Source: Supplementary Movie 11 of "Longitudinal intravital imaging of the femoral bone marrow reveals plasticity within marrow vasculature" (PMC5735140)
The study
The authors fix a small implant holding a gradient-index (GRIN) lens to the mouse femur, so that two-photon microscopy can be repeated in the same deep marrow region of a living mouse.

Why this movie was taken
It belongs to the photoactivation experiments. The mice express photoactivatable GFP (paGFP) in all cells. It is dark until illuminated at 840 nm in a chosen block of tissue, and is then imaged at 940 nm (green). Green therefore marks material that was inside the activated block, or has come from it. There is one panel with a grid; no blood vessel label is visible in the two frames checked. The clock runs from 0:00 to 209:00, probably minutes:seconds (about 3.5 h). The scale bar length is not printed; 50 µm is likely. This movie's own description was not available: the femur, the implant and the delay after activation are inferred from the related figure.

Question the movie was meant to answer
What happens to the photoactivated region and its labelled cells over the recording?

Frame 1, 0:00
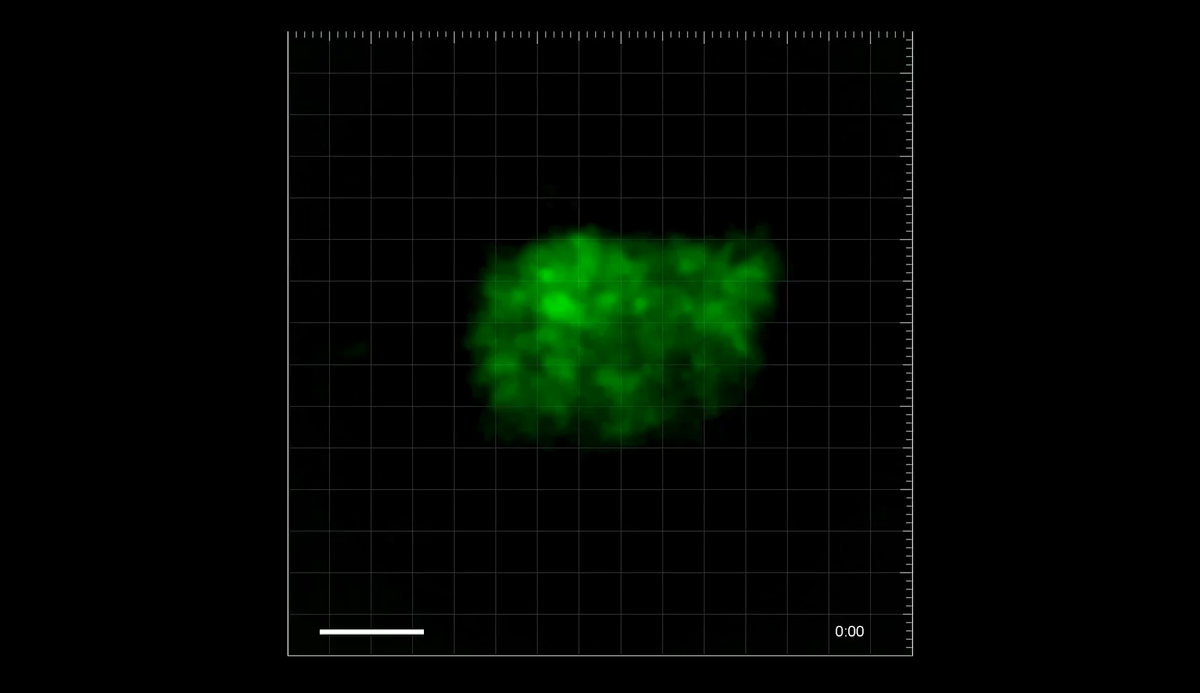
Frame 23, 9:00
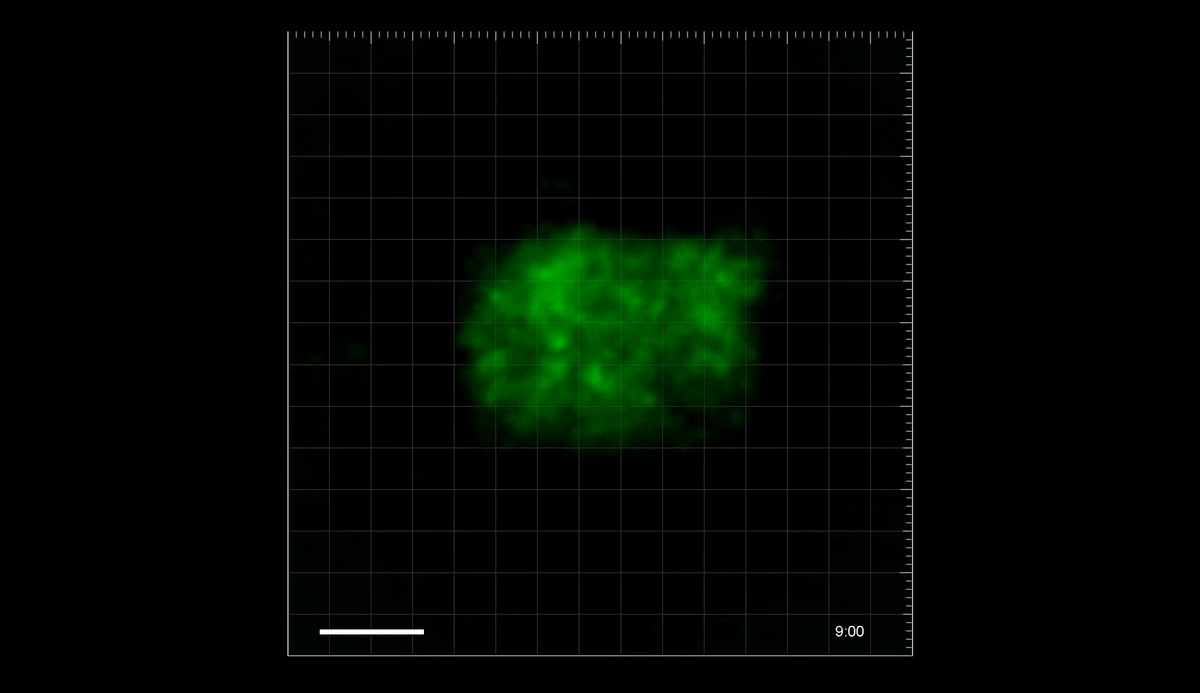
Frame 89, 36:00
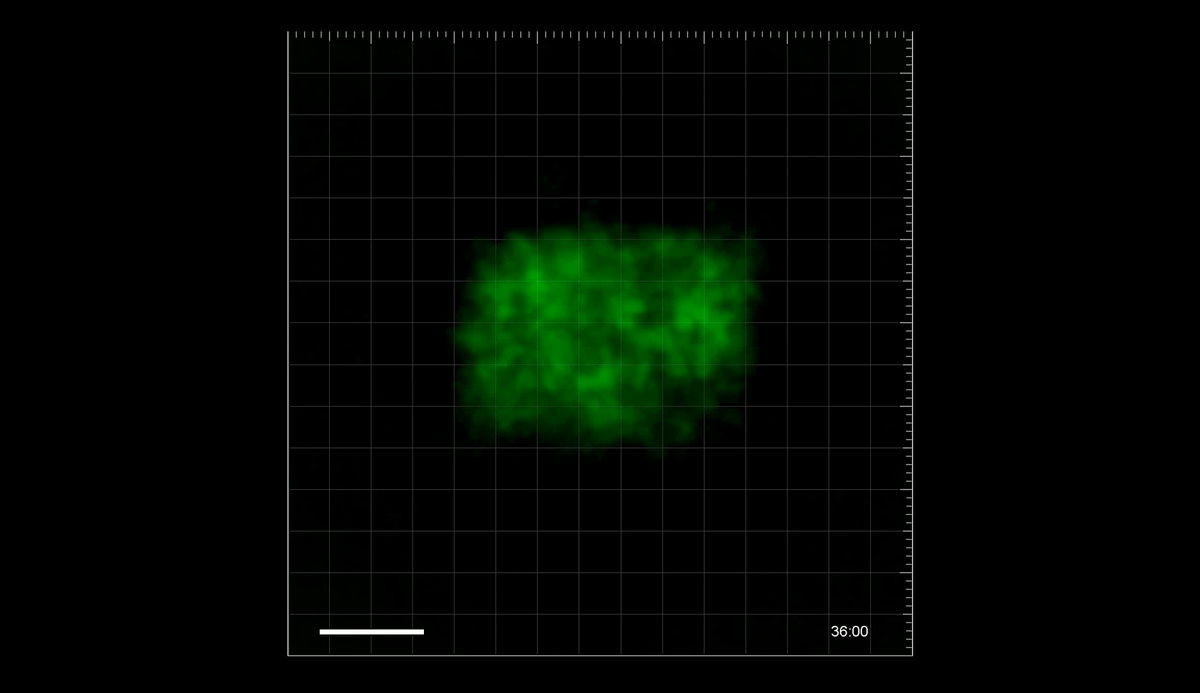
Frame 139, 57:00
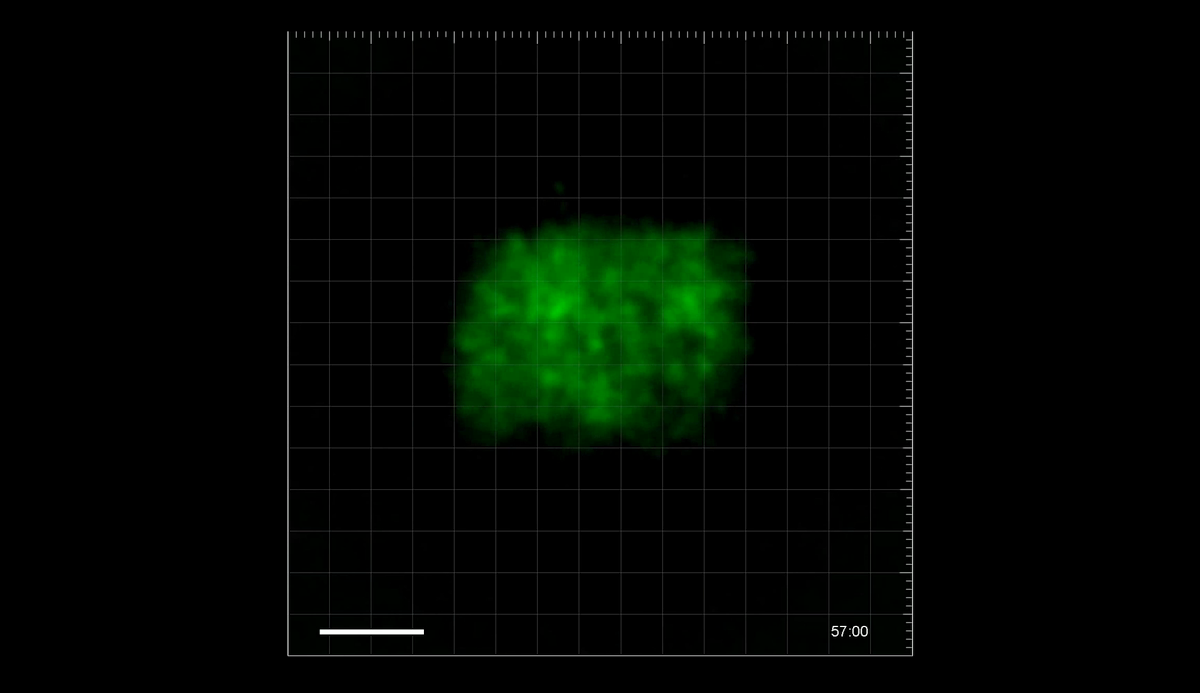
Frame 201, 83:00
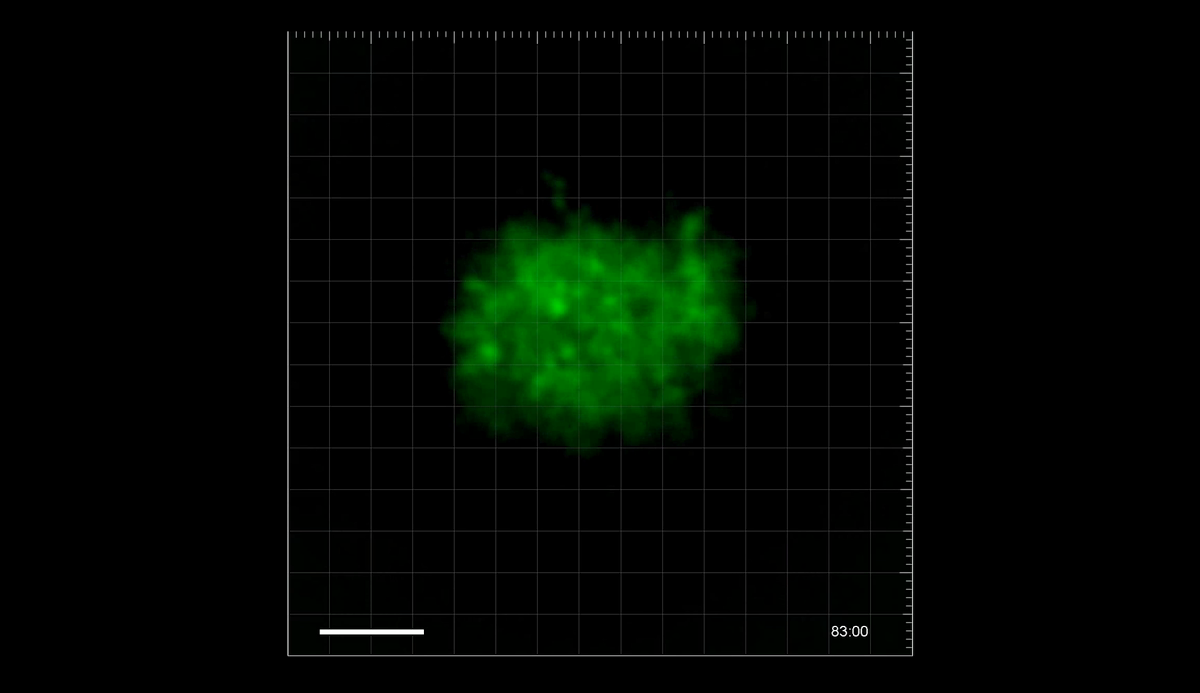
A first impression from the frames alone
Interior turns over but the borders barely widen, as if cells are caged. Seen: the fine interior pattern is largely replaced within an hour (the notes give correlations of about 0.7 at 1 min, 0.4 at 10 min and 0.2 at 1 h), yet the drift-corrected main borders stay within about 6 µm for 3.5 h. Inference: if that turnover were free lateral mixing over roughly one cell diameter per hour, the edges should have blurred by something like two cell diameters. Motion may therefore be confined: cells swap within small pockets, change shape, or move back and forth. A mixed population is another explanation, with most cells fixed and a motile minority crossing the plane. Depth jitter of a thin labelled slab is the main rival.

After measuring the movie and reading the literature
Labelled marrow block mixes, and its edges blur
In the one block of light-tagged bone-marrow cells examined, the fine pattern is largely replaced within an hour and the block's edges blur as well, at least as much as slow random cell movement would predict, so the movie gives no good reason to think that all the cells are tightly caged.

What could not be tested comes first: there are no single-cell tracks, no fixed-tissue control and no independent recording. Everything below concerns one block in one mouse.

The first reader saw a paradox: the interior of a photoactivated marrow block reshuffles within an hour, yet its borders stay put, as if cells were caged.

The reshuffling is seen. Interior pattern correlation falls from 0.82 at 1 min to 0.59 at 10 and 0.33 at 60 min in the first two hours, and similarly afterwards; shifting small patches does not restore it. Movie 10 is the same recording from minute 120 with vessels shown. There vessel patches keep 0.93 correlation at 10 min while cell patches drop to 0.59, so jitter is unlikely to be the main cause, though vessels are coarser and cover only the second half.

The fixed border depends on the threshold. The 25% contour hardly moves, but the 10% width grows and edge sigma rises from 8.6 to 11.6 µm by 113 min and 13.7 µm by 204 min. Three of four sides widen before the seam at 119-120 min, the bottom does not; by 204 min all four are wider than at 30 min. Against this, the seam doubles faint background pixels, and with the halo clipped little widening is added after 113 min.

I put simulated slabs through the same measurement, six runs per model. Free movement at 0.15-0.25 µm²/min, or a fast minority over slower cells, fits the interior. Cages of 3, 5 and 8 µm fit the interior about as well in the second part, so the interior alone cannot decide. The edge can: 0 of 18 cage runs reached the observed growth (7.7 and 10.6 µm). Free movement from an edge as wide as the real one predicts 7.2±2.4 and 10.6±2.5 µm and reached the observed values in 3 and 4 of 6 runs. Sharper starting edges fell short in every run, so the match is not exact: the real edge widened as much as, or more than, free movement predicts. That is the opposite of the reader's claim. A sessile or caged majority with some escaping cells was not simulated and is not excluded.

The source paper describes mostly stationary cells at first, the first leaving after 50-60 min and many migrating after 90, and Fig. 7c follows a labelled cell outside the block. Activation took about 40 min, so the edge starts blurred. Tracking in tibia (PMC11466647) likewise finds nearly sessile and motile marrow cells together.

Conclusion: turnover seen; border stability a threshold effect; caging of the whole population not supported; the kind of movement is inferred and untested.

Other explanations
1. All cells tightly caged: about 5%. FOR: interior decay can be fitted, after the seam even slightly best (5 µm, 60 min: rms 0.018; 0.049 before). AGAINST: edge growth by 113 and 204 min of 1.3±2.6 and 0.5±3.2 (3 µm), 2.5±2.9 and 0.7±4.5 (5 µm), 3.2±3.2 and 3.6±4.4 (8 µm); 0 of 18 cage runs reached the observed 7.7 or 10.6. But with the halo clipped the later observed values (6.1) are nearer the upper end of the loose cages.
2. Caged or sessile majority plus a few escaping cells that widen the edge: about 15%, NOT excluded. This exact mixture was not simulated; a nearly fixed majority (80% at D=0.05) fits the interior poorly (0.072, 0.106) and widens too little. The authors' 'majority stationary' text favours a form of it.
3. Depth or focus jitter as main cause of turnover: about 10%. FOR: nominal 9 µm slab, coarse z steps. AGAINST: stable vessel pattern, but vessels are coarser, partly saturated, and seen only from minute 120. Jitter need not widen the edge.
4. Display or session change: accounts for some of the halo after 120 min; 3 of 4 sides had widened before it.
5. Image noise: lowers the 1-min value, but does not give continuing decay.

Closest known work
PMC5735140 (source, opened): same recording; stationary majority and emigrating cells; no mixing or edge measurement. PMC11466647 (opened, passages; nearest other): tibial marrow, mean displacement rate 0.52-0.55 µm/min for B cells; plasma cells 62% at 0.21 and 38% at 0.96 µm/min. Same: nearly sessile and motile marrow cells coexist. Differs: tracked B-lineage cells, not a whole labelled block. PMC4649139, PMC9346000: abstracts only. Left as new: only the comparison of interior turnover with edge spread, on one block, and it removes the claimed paradox. Five searches (26, 27, 30, 31, 37) showed no paper making it; that is a limited search.

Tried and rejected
Strip fits with free plateau and offset: unstable, sigma up to 28 µm. Whole-frame registration of Movie 10 green: locked onto the grid. Local warping as the cause of decorrelation: rejected. Post-120-min halo as evidence of emigration: confounded by the seam. Movie 10 as replicate: same data. Few-seed simulation: growth below theory; a check and 36 gave larger growth with other seeds; a check simulation crashed on an empty bin; a check, six fresh seeds with matched clipping, is the one relied on and is less favourable to an exact match. The 'jackknife' wording in my first draft was wrong: a check only shifted which frames were used.

